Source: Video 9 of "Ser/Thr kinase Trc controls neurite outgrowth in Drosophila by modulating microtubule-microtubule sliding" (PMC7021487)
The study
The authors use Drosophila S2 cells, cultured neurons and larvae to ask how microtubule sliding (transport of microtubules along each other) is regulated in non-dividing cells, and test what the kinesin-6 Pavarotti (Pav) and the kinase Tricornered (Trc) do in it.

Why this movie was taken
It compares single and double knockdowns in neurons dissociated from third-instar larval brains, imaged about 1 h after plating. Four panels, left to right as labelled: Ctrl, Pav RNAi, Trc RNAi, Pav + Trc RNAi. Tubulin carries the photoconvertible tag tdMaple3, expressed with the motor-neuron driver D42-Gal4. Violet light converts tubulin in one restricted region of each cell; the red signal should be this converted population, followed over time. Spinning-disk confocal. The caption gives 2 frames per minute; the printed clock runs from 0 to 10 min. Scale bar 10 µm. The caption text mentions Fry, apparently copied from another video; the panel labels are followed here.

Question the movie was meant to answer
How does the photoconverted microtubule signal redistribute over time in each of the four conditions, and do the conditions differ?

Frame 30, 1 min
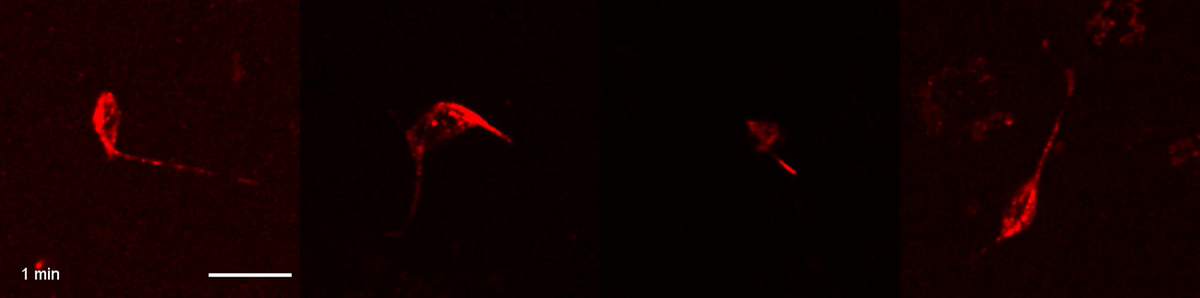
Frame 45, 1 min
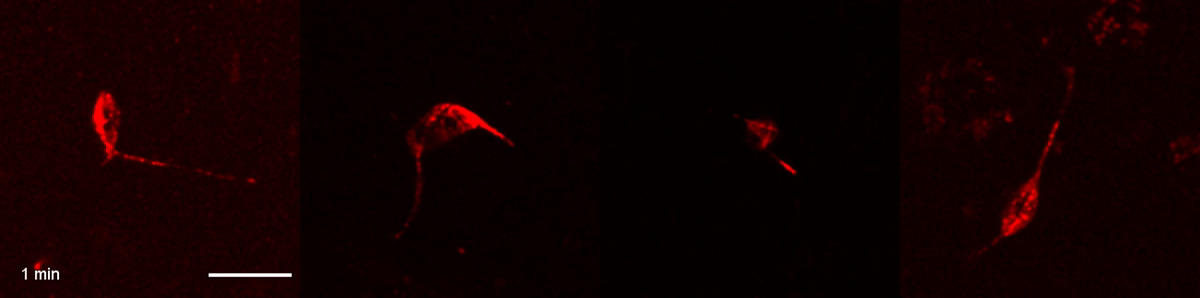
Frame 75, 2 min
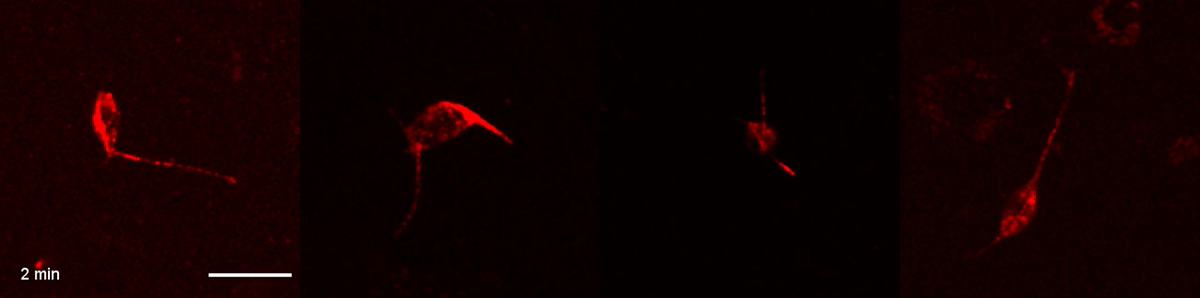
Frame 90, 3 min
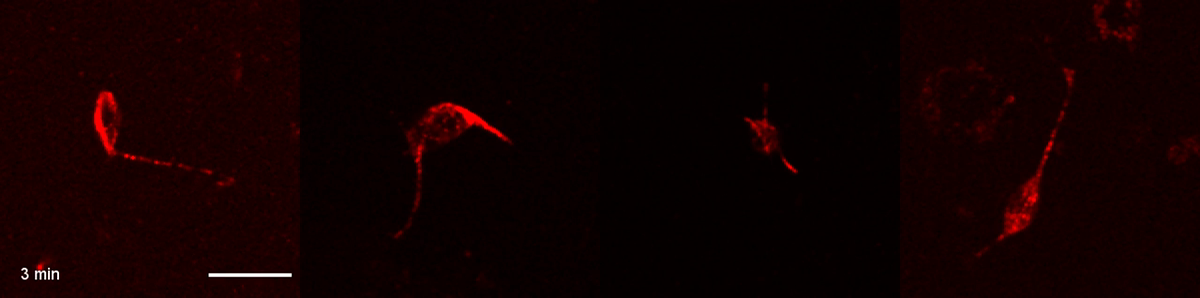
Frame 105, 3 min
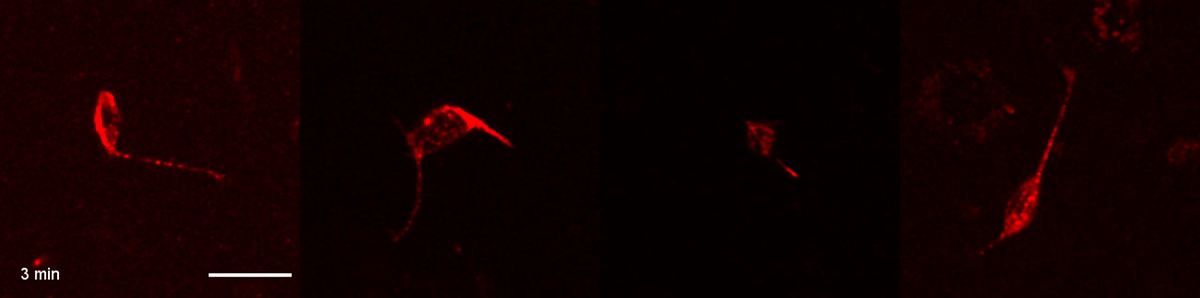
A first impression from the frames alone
Mark fills the second neurite slowly, from base to mid-shaft, while the distal third stays dim. Frames: a faint trace reaches the tip within the first minute. After that the strongest signal is at the base and proximal shaft (frames 90 and 150), then extends into the middle (frames 210-225 and 255-316). The hooked distal part never catches up and the neurite does not lengthen. Established: free dimers would spread along a process this short within about a minute or so. Inference: a filling boundary that takes minutes and leaves a lasting gradient fits slow polymer entry, or slow incorporation into a proximally concentrated array, better than free diffusion alone. The notes record the total gain but not its changing profile. Brightening at the base reversed between images, and focus may contribute.

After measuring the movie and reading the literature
Second neurite fills slowly, unevenly, without one front
In one Pavarotti-depleted neuron, marked tubulin built up over ten minutes in an initially dim branch, with the base and the tip levelling early and the shaft between them rising slowly, which does not look like a single boundary moving from base to tip.

The deciding tests, normalisation to unconverted tubulin and a z-stack, cannot be run on this movie; mechanism is therefore untested. Two later checks also went against my first reading and are included.

Violet light marked tubulin on one side of this Pav RNAi soma and its first neurite (Fig. 5A). The second neurite, opposite, starts dim. What is seen in this one cell: over 10 min it gains about six-fold without lengthening, unsaturated, keeping a proximal-heavy gradient. The hooked tip lights within the first minute or so, is brightest at about 4-5 min and ends no brighter than early (0.75), while shaft boxes gain 1.8- to 2.8-fold.

Is there a boundary that advances? Partly near the base: half-rise in the first four bins is ordered (1.0 to 5.0 min), and simulations of a fixed profile do not produce this. Beyond that the order breaks: distal shaft and tip reach half before the mid-proximal shaft, and rank order over all bins is nil (rho 0.0), although the same test finds simulated fronts of 1-4 µm/min. Very slow fronts escape this test and are disfavoured only by fit. The reader's later 'extension into the middle' at 7-8 min is a passing excess. 'Distal third stays dim' fits the hook, not the distal shaft.

Repeats: slow gain in 4 of 5 knockdown neurites and 0 of 3 controls; the one non-gaining knockdown neurite lies beside the converted zone. The tip gains less than the shaft in 3 of 3 tested; base-first order in 2 of 3. With one cell per panel this supports no claim about Pav specifically, though it agrees with the authors' averages of more outward movement after knockdown (Fig. 5B).

Interpretation (inferred): free dimers should even out over 9 µm in seconds, so a slow step is needed. A quick soluble share that reaches the tip, then slow loading of a shaft array, accounts for an early tip plateau with a rising shaft. Sliding and subunit exchange both remain possible. Tip sway and blurring may explain much of the plateau. The reader's weak claim, that diffusion alone is insufficient, stands; the single advancing boundary does not.

The paper displays the gain (Fig. 5A) and counts it as pixels outside the zone; no profile is described. Sliding in nascent fly axons (PMC4739764) and supply plus incorporation in neurites (PMC9635824) are known. What is left is a small, uncontrolled detail of an expected slow fill.

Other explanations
1. One front at >=1 µm/min along the whole neurite, about 0.05. Against: no arrival order in Pav (rho 0.0; test validated on simulations); a fixed profile fits better (1.36M versus 2.13M or more). For: base-first order in the proximal half in 2 of 3.
2. Slow front (<=0.5 µm/min) or polymer limited to the proximal part, about 0.2. For: base-first order over 0-4 µm in Pav and double, hook plateau; the arrival test has no power for this speed (simulated rho -0.36 to 0.22). Against: distal shaft half-rise 3.5 min and 2.2-fold gain; poorer fit (1.63M versus 1.36M; 11.7 versus 10.0 with free parameters).
3. Fixed profile scaling in time, about 0.1. For: best simple fits. Against: base and tip depart from it; separate rates per box fit slightly better (8.6 versus 10.0).
4. Focus and tip movement produce the hook plateau, about 0.35 as main cause of that part. For: hook sways, fluctuates several-fold, distal width grows from about 4.5 to 6 px while the proximal stays 4-5. Against: tip plateau in two other cells. Not testable without z.
5. Free diffusion from a constant source alone, <0.05: residual 2.03M versus 1.37M.
6. Conversion by imaging light, <0.1. Against: 3 of 3 controls do not gain. For: whole-cell red sum rises 240 to about 300, uninterpretable because the donor is saturated.
7. Individual moving microtubules: no outward texture displacement; 30 s sampling cannot exclude sliding.

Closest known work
PMC7021487 (source, opened): same cell and gain; profile over time not given.
PMC4739764 (opened by passages), the nearest other paper: same lab, photoconverted tubulin in nascent Drosophila axons, microtubules slide both ways. It converts a small area of axon and does not measure filling from the soma.
PMC9635824 (opened by passages): converted tubulin patches in mouse neurites flow retrogradely (0.61 µm/min minor neurites, 0.23 axon), with tubulin diffusing or transported in and built into polymer. Different species and labelling; no fill profile in the passages read.
PMC4639704 (title and opening only): simulations of motor-driven bundle expansion.
Left as new: only the uneven profile (early tip plateau, slow shaft gain), in three cells.

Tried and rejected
Withdrawn: 'fills in parallel with a fixed profile' (rejected at base and tip). Quarter shares gave a falling tip share (rho -0.63 after 1.5 min), but the detected tip moves up to 1.5 µm, so fixed boxes were added. Diffusion, exchange, slow-source, two-component and front models were fitted; only ranking is trusted, as noise is large and correlated. Texture lag correlation showed no outward motion. Second singular component had no monotonic trend (p 0.31). A check failed on an import; a check stopped at the right Fry neurite, rerun in a check.

